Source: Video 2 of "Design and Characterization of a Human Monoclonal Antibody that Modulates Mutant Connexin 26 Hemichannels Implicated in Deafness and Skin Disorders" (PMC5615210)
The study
The authors selected a human antibody, abEC1.1, against a peptide from an extracellular loop of connexin 26 (Cx26). Connexins form unpaired hemichannels in the cell membrane and gap junction channels between neighbouring cells. They test how the antibody acts on each in cell lines and in cultured mouse cochlea.

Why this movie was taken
It is the dye transfer assay in cochlear organotypic cultures from P5 C57BL6/N mice, in non-sensory cells of the lesser epithelial ridge. Left panel: control, no antibody. Right panel: after 4 h of incubation with abEC1.1 (952 nM). A glass patch pipette filled with Lucifer Yellow, a fluorescent dye used to probe gap junction permeability, is sealed onto one cell, and the membrane patch under it is then ruptured to let dye into that cell. Grey shows the tissue; the red-yellow-white overlay appears to be false-colour dye fluorescence (no colour key is given). Images were acquired at 1 per second; the printed clock runs from 0 to 297 s over 100 frames, about 3 s apart. Scale bars 20 µm.

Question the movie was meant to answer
Does incubation with the antibody affect dye transfer between neighbouring cells, compared with control?

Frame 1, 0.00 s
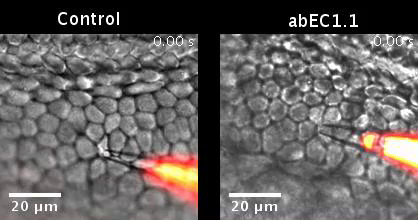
The lesser epithelial ridge of this P5 cochlea is a sheet of non-sensory cells, closely packed and polygonal in both cultures. From other work, such cells are densely coupled by gap junctions built mainly from Cx26 and Cx30. Six connexins form a hemichannel, and two hemichannels docked across the gap between neighbours make a channel that passes ions, second messengers such as IP3, and metabolites. This lets the developing epithelium share signals and buffer ions as a network. Undocked hemichannels instead open to the outside, releasing ATP among other molecules.

Lucifer Yellow, a small anionic dye that crosses intact membrane poorly, tests the docked channels: once inside one cell, it should reach others mainly through them. An antibody against an extracellular loop can readily reach unpaired hemichannels, but in docked channels the loops are buried at the junction. Four hours might still allow an effect if the antibody stopped new hemichannels from docking, so the outcome is open.

At 0 s neither epithelium has visibly taken up dye. The dye in each pipette still ends more than 10 µm short of its tip, so the unlabelled cells cannot show whether the membrane patch is intact or already ruptured. Both networks are at baseline, with their coupling untested.

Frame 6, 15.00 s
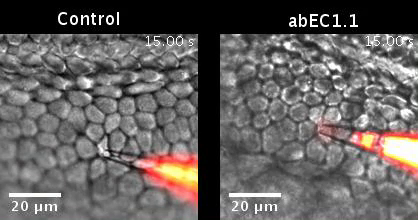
The patched cell in the antibody-treated epithelium has probably begun to take up Lucifer Yellow. A faint signal appears at the pipette tip at about 9 s and strengthens through 15 s, extending slightly beyond the glass walls, as expected if the membrane patch has ruptured and joined the pipette to the cytoplasm. Dye also advances down the pipette shank, so diffusion to the tip, as well as through the narrow opening, probably limits how fast this cell fills. A small leak around the seal could look similar this early, but dye retained within a cell outline would argue against it.

Neighbouring cells show no clear labelling yet, so the junctions remain untested: the donor cell must fill before a steep gradient can drive dye through them. The control cell is still unlabelled. That lag probably reflects later rupture or slower dye delivery and says nothing about coupling or antibody action, so transfer should be timed from each cell's own filling.

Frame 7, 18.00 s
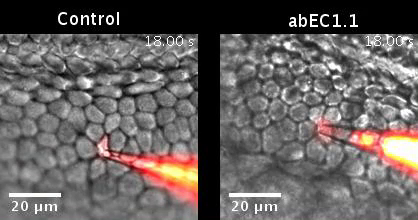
The patched control cell has now taken up Lucifer Yellow, so its membrane patch has almost certainly ruptured and its cytoplasm is continuous with the pipette. Unlabelled at 15 s, the small wedge-shaped cell at the tip is labelled throughout by 18 s, and most of the dye stops at its borders. That pattern favours filling of one cell over a leak around the seal, which should spread as a halo. A small molecule can diffuse across a cell this size in well under a second, and dye reaches the end of this pipette in the same 3 s, so delivery down the pipette probably sets the timing and the patch may have opened earlier.

The antibody-treated donor is loading too: its signal roughly doubles between 15 and 18 s, about 9 s after it first appeared. The two donors are therefore at a similar early stage despite their different starts. Neighbours in both epithelia remain unlabelled. With both donors still faint, dye crossing the junctions could be below detection, so this shows neither weak coupling nor block by abEC1.1.

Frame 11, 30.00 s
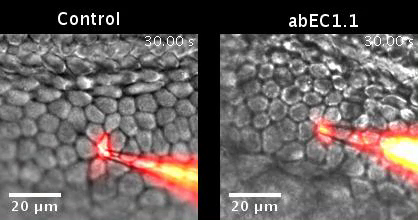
Lucifer Yellow has probably begun crossing gap junctions in the control epithelium. The cell just below the donor labels out to its own borders from about 21 s and strengthens through 30 s as the donor brightens. Such confined filling fits entry through docked channels better than leaked dye, although the pipette may have breached both cells or both profiles may belong to one cell. The two cells flanking the donor's upper end gain a weaker tint, strongest along the donor border, which could be early transfer or blur. Uneven labelling could reflect differences in channel number, contact area or cell volume.

The antibody-treated donor keeps loading, and the cell just above it gains a first faint tint at 27-30 s, with no clear signal in its other neighbours. The two donors now look similarly bright, so slow loading alone does not readily explain the fainter neighbours. Reduced coupling is possible. However, the pipette tip overlies the treated donor and adds its own dye to the signal, the two panels may be scaled differently, and strongly coupled neighbours could dilute dye below detection. Block by abEC1.1 remains unproven.

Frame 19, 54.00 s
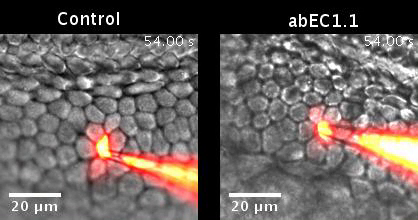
Gap junctions are now probably passing Lucifer Yellow in both epithelia. In the control, the donor brightens steeply to about 45 s and goes on rising. Dye fills the upper-left neighbour and the one on the pipette side out to their own borders, a second cell below the donor on the pipette side is labelled, and by 54 s a faint tint reaches the cell above. Several separate cells labelling around one donor makes a double breach by the pipette an unlikely explanation, and favours docked channels over a leak.

In the antibody-treated epithelium, the cell just above the donor becomes clearly labelled by about 39 s and strengthens through 54 s, with weaker signal in the other upper neighbour and in the cells beside and below the donor. Four hours of abEC1.1 has therefore probably not abolished coupling, as expected if the loops of docked channels are shielded. The control still holds more dye in more neighbours, although the two donors look about equally bright over this interval. A partial reduction would fit that lag, but the pipette tip over the treated donor may inflate its apparent loading, and cell contacts differ, so the cause is open.

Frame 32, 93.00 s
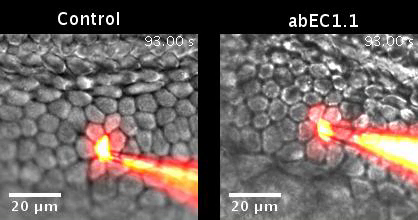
Lucifer Yellow keeps moving from both donors into the surrounding cells, and the antibody-treated epithelium has nearly closed its earlier gap with the control. Away from the pipette, dye covers roughly 290 µm² there against 320 in the control, compared with about 190 against 290 at 54 s. The other cell along the upper side of the treated donor, the one on the side away from the pipette, and two below gain clear dye by 93 s. abEC1.1 has thus left functional junctions with several partners, which weakens the case for a strong block. A modest reduction remains possible in this single pair of recordings.

In the control, the cell above and the lower cell on the pipette side show the clearest gains. The neighbour on the side away from the pipette is an exception: its signal falls off within a few micrometres of the donor and looks like a fringe of blurred light, so that contact may be weakly coupled.

Most labelled neighbours are tinted fairly evenly but stay much dimmer than their donor. Dye therefore probably mixes quickly within the cytoplasm, with the junctions as the slower step. Cells farther out remain largely unlabelled, perhaps because each transfer dilutes the dye below detection.

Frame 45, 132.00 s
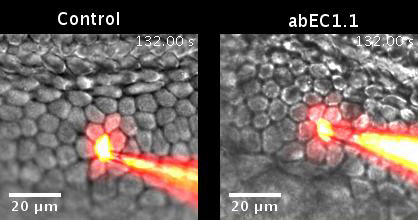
Lucifer Yellow has probably made a second junctional step in both epithelia, at about the same time. In the antibody-treated culture, two small cells beyond the donor's upper neighbours, barely labelled at 93 s, gain a faint tint from about 105-111 s that persists through 132 s. The cell on their far side from the pipette and another on the pipette side also begin to label. In the control, two outer cells flanking the upper neighbours gain a similar tint from about 108 s. These cells do not appear to touch the donors, so dye most likely reached them through first-ring cells. Junctions between those cells and the next row would then also be open after 4 h of abEC1.1, which weakens the case for a strong block further. Blurred light from the strengthening first ring could add to so faint a signal.

The treated first ring gains dye gradually, including the cells beside and below the donor; in the control, the cell above the donor also strengthens. The donors are near the top of the display range, so whether pipette delivery now balances loss into the neighbours cannot be read from them. A modest reduction in coupling still cannot be excluded.

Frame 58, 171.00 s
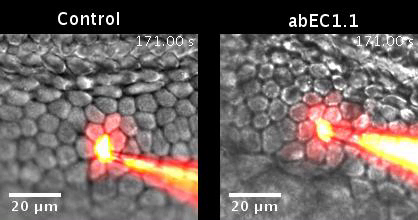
The antibody-treated epithelium continues to pass Lucifer Yellow outward, and its second ring is now convincing. The two small cells beyond the donor's upper neighbours roughly double their signal by 171 s, and the cell on their far side from the pipette does the same. An oval cell beside the lower neighbours holds a clear tint, and first traces appear from about 150 s in a broad cell beneath it and in a cell beyond the neighbour on the side away from the pipette. These cells label within their own outlines and on different sides of the donor. Blurred light, which I raised earlier, is therefore a weaker explanation than successive crossings of docked channels. Junctions between several neighbour pairs, not just those of the donor, probably remain open after 4 h of abEC1.1.

The control changes less: its outer cells beside the upper neighbours gain some dye, and one farther toward the pipette side begins to tint. The treated culture now labels at least as many cells, but this does not show stronger coupling, because dye delivery and cell contacts differ between the two. A modest reduction still cannot be excluded.

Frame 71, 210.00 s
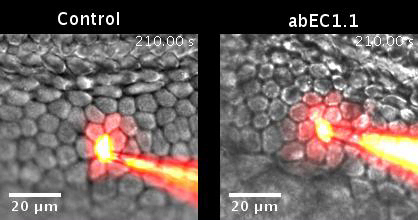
Both epithelia are still passing Lucifer Yellow outward through coupled cells, with no sign of a plateau in the outer rows. In the antibody-treated culture, the two small cells beyond the upper neighbours brighten by more than a third between 171 and 210 s, and the cell beyond the neighbour on the side away from the pipette goes from a trace to a clear tint. The oval and broad cells below strengthen, and a cell beyond the upper row on the pipette side labels, probably a third step. The donor's upper neighbour also brightens well above the rest of its ring. This again is what open docked channels would give after 4 h of abEC1.1.

In the control, the outer cells flanking the upper neighbours keep gaining dye, and so does the cell beyond them toward the pipette side. Most first-ring cells look constant, but several are at a level where the display hardly registers further dye, so they need not be in balance. The neighbour away from the pipette still shows little more than a fringe beside the donor.

Neither network shows a sudden arrest or loss of dye, so there is no sign of junctions closing. A strong block looks unlikely, but this single pair cannot rule out a modest reduction.

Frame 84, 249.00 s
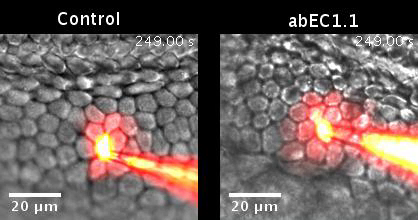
Lucifer Yellow keeps spreading through both coupled networks. In the control, the second-row cells flanking the upper neighbours gain dye faster than before, rising by about a third to a half by 249 s. The cell beyond them toward the pipette side is now distinctly labelled, probably a third row, and a first tint enters another cell at the upper left. The antibody-treated network also goes on filling: its two small upper cells gain about a third more signal, the cells beyond the ring on the other sides strengthen, and the donor's upper neighbour brightens further. Continued filling of outer cells while most inner ones look constant fits a gradient that still drives dye across successive junctions.

The persistent spread after abEC1.1 still fits docked channels remaining open. One alternative is that Cx30 carries dye past blocked Cx26. In other work, however, each Cx30 channel passed far less Lucifer Yellow than a Cx26 channel (PMC11415307), and abEC1.1 also inhibited Cx30 hemichannels, which share its predicted binding sequence (PMC6584803). Channels containing Cx26 therefore probably contribute. The assay does not test unpaired hemichannels, and a modest loss of coupling remains possible.

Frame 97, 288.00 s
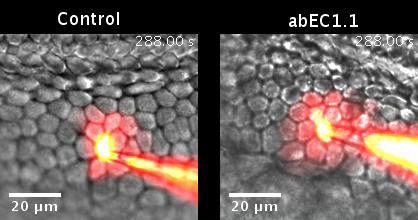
Lucifer Yellow is still moving outward through both coupled networks, slowly but measurably. The control's outer cells beside its upper neighbours gain roughly a third more signal between 249 and 288 s, and the cell at their upper left becomes clearly labelled, most strongly on the side facing labelled cells. In the antibody-treated culture, the cells beyond the ring on the upper, far and lower sides also strengthen, though the two brightest outer cells now approach the level where the display registers little further gain. The first and second rings hold their dye, so the junctions show no sign of late closure.

Near the end of the recording, dye reaches second-row cells and probably some beyond in both epithelia, and the treated patch is the larger, about 670 µm² away from the pipette against 420. The simplest reading is that 4 h of abEC1.1 leaves gap junction transfer largely intact, probably because docking shields the extracellular loops. Antibody binding is not shown here, however, so poor access to these junctions could give the same result. The donors look saturated, which hides the donor-to-neighbour ratio needed to detect a modest reduction.

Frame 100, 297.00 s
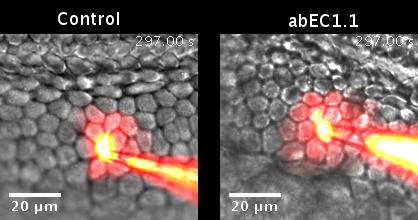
Both coupled networks change only slightly over these last 9 s, in the direction they were already going: several outer cells gain a little more Lucifer Yellow, the rest hold theirs, and no new cell labels. This is not equilibrium. Most neighbours stay far dimmer than donors still connected to their pipettes, so a gradient persists and dye keeps flowing outward, too slowly to see easily over so short an interval. Held labelling does not exclude a slow leak across outer membranes, because the pipette can replace lost dye.

Over the whole recording, cells treated with abEC1.1 for 4 h passed dye to several neighbours, on to a second row and probably a little beyond, at least as far as the control. They started behind, with fainter neighbours at 30-54 s, and ended with the larger labelled patch. Incubation therefore did not visibly prevent transfer. This pair cannot show whether permeability was unchanged; replicates, with unsaturated donor signals and matched dye delivery, would be needed to detect a modest reduction.

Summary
Non-sensory cells of the lesser epithelial ridge form a coupled sheet in which docked connexin channels let small molecules pass between cytoplasms. At 0 s no cell held Lucifer Yellow, and the dye in both pipettes stopped short of the tips. Dye appeared at the treated cell's pipette tip at about 9 s and filled the control donor by 18 s. Control neighbours labelled within their own outlines from about 21 s and by 54 s. In the abEC1.1 culture the first neighbour was faint at 27-30 s and clear by about 39 s, and others followed by 93 s. A second row took up a first tint in both cultures at about 105-111 s and strengthened from then on. Dye was still entering outer cells of both networks at 288 s, probably including a third row, so the sheets never reached a plateau, although many first-ring cells looked constant because the display hardly registers further dye at their level. Fairly even labelling inside most cells, with sharp steps at their borders, suggests that junctions, more than cytoplasmic diffusion, set the pace. Neither network showed late closure.

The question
Four hours of abEC1.1 did not visibly prevent dye transfer. The movie answers the question partly: clearly against a complete block, but not on a modest reduction. At 30-54 s the control was ahead, although the two donors looked similarly bright, so slow loading is not an obvious excuse; the pipette tip over the treated donor may, however, have inflated its apparent loading. By 93 s the gap had nearly closed, and at 297 s the treated patch was the larger, about 670 µm² away from the pipette against 420. Burial of the loops in docked channels probably explains the transfer, although antibody binding is not shown. One pair of cells, unequal dye delivery, unknown scaling of each panel and saturated donors prevent a quantitative comparison. Unpaired hemichannels were not tested.

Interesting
1. One control neighbour, on the donor's side away from the pipette, never clearly fills: at 297 s its signal still falls off away from the donor, while other neighbours, and even second-row cells, are labelled across their width. The contact may lack open channels, or the cells may not truly touch; its signal may be only blurred light. The difference is clear, its cause uncertain. Dual patch conductance of that pair and Cx26/Cx30 plaque staining would help.

2. The treated donor's upper neighbour goes on brightening between about 171 and 297 s, well beyond its other neighbours. Stronger coupling is possible, as are overlapping cell profiles, small volume or blur from the donor. The difference is fairly clear, its cause uncertain. Confocal stacks and dual patch recording would help.

3. Control dye spreads mostly upward from the donor, and cells beyond the lower neighbours stay unlabelled at 297 s; in the treated culture an oval and a broad cell on the lower side do label. Coupling could vary across the ridge, or larger cells may dilute dye. My confidence is low. Mapping spread from many donors, corrected for volume, would test this.

